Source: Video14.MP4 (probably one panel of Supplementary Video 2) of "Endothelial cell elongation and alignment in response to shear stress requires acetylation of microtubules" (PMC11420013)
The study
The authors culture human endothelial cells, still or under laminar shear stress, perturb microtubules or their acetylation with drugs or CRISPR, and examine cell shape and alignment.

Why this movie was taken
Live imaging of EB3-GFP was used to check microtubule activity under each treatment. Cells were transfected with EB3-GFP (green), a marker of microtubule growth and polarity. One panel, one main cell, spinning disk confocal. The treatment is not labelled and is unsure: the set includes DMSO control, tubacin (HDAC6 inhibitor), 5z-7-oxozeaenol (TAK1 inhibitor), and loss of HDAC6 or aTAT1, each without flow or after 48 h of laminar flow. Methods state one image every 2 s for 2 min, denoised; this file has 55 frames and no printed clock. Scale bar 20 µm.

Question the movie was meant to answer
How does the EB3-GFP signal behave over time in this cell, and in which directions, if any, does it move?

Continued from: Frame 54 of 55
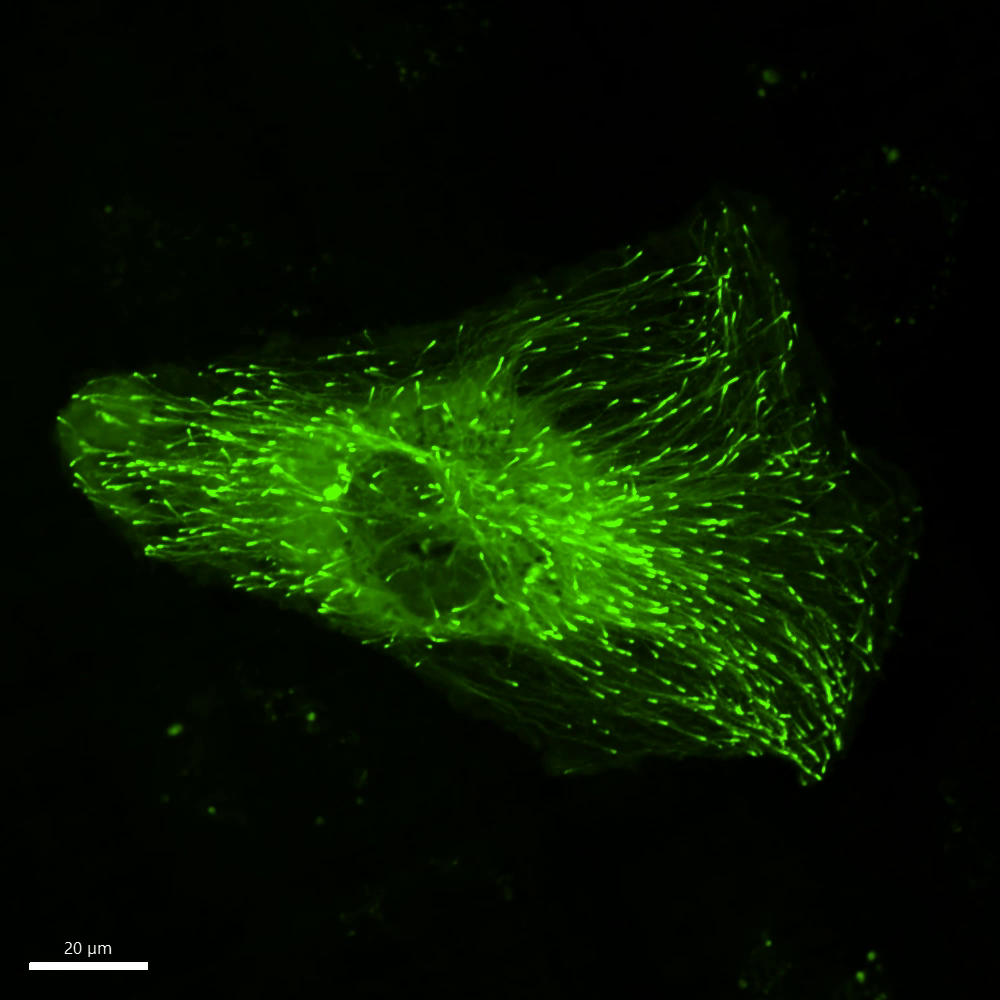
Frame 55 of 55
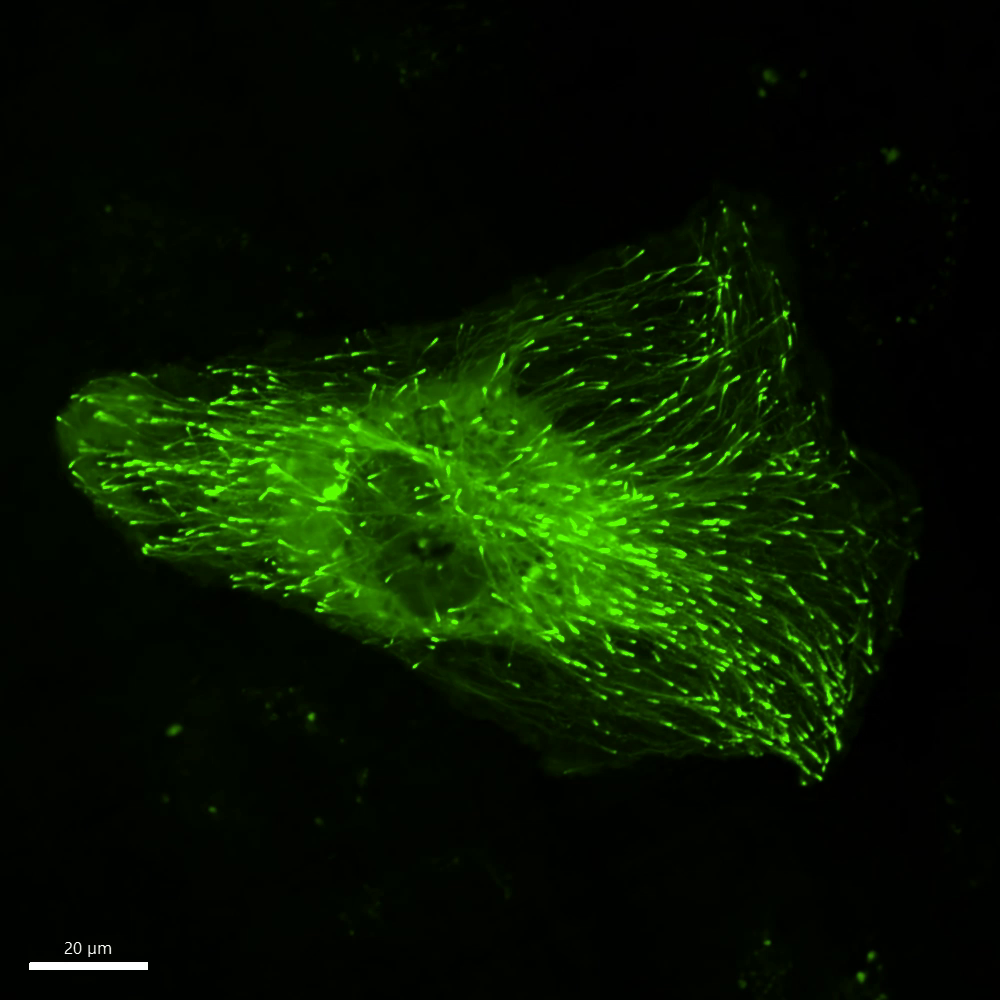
Microtubule plus ends are still growing outward when the movie ends. Over this single interval, an isolated EB3-GFP comet at the fan's upper edge and the outermost ones on the lower side of the narrow arm each advance about 0.5 µm in opposite directions. That is roughly 0.25 to 0.3 µm/s if frames are 2 s apart, though so short a step makes the rate approximate. Below the nucleus, another comet moves a similar distance toward the near flank, so the recent losses there have not ended crosswise growth. The bright ends at the fan's lower corner barely move.

The cell therefore seems to sustain growth by replacing ends that stop, rather than by each microtubule growing without pause. EB3 marks only growing ends, so this movie cannot show how fast microtubules shorten, how long they survive or whether they are acetylated, which leaves the treatment open.

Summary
Microtubules lengthen by adding tubulin at their plus ends, and EB3-GFP binds the fresh GTP-tubulin cap, so each moving comet is one growing end. Times assume 2 s per frame. Hundreds of ends grow throughout the movie (0 to 108 s), mostly from around the nucleus toward the broad fan or the narrow tip. Most tracked comets move at 0.12 to 0.32 µm/s, with a median near 0.24 µm/s in both arms and no slowdown. During the first 20 to 40 s the fan brightens and more ends appear along the broad margin. The brightening is graded across the field and includes immobile debris outside the cell, so it comes from the imaging, probably focus or illumination, and is not evidence of new growth. A crosswise minority grows toward the flanks, and polarity over the nuclear areas is mixed (26 to 66 s). Some crosswise ends stall, dim and disappear, often 5 to 10 µm short of the edge; others slow, bend parallel to the flank and resume growth toward the fan (74 to 108 s). The number of comets in the narrow arm stays about constant, probably because new ends replace those that stop. The cell's outline changes little, so this turnover continues within a nearly stable shape.

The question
EB3-GFP forms comets that appear, advance along curved paths and disappear, with a stable density once the brightening ends. About 95% of tracked ends in the narrow arm head for its tip. In the fan about two thirds stay within 45° of the long axis and roughly a tenth point back toward the narrow arm. Others move toward the flanks, along the broad margin, or at mixed angles over the nucleus. This motion reports growing tips; individual EB molecules exchange rapidly there (PMC6398475). The movie answers the question clearly for this cell's overall behaviour: frames 3 to 18 show direction, 14 and 26 to 34 mixed polarity, and 38 to 54 stalling, loss and turning. It answers less firmly for rates, because the interval is assumed. It cannot identify the treatment or its effect.

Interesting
1. Bright, slow signals persist at the fan's lower corner, although individual comets there could be followed only for about 10 to 30 s and the cluster keeps changing shape. Arrivals probably replace losses; CLASPs, which stabilise microtubules at cell edges in other cells (PMC6373834), may also hold ends. I am sure of the persistence, not the cause. Faster imaging with adhesion and CLASP markers, then CLASP depletion, would test this.

2. Much of the narrow tip has diffuse EB3-GFP but few comets, although ends line its edges and two grow into it from about 84 s. Thick cytoplasm, actin or organelles may exclude microtubules, or ends may lie out of focus. The pattern is clear; exclusion is a guess. Z-stacks with tubulin and actin labels would distinguish these.

3. Comets on different headings cross two adjacent dark nuclear areas, and their paths do not converge on one bright point, including the bright body beside the nucleus. The cell may have two nuclei or one lobed nucleus, with some microtubules started away from the centrosome. Mixed polarity is fairly certain; the origins are not. DNA, centrosome and Golgi labels, with regrowth after cold or nocodazole, would test both.

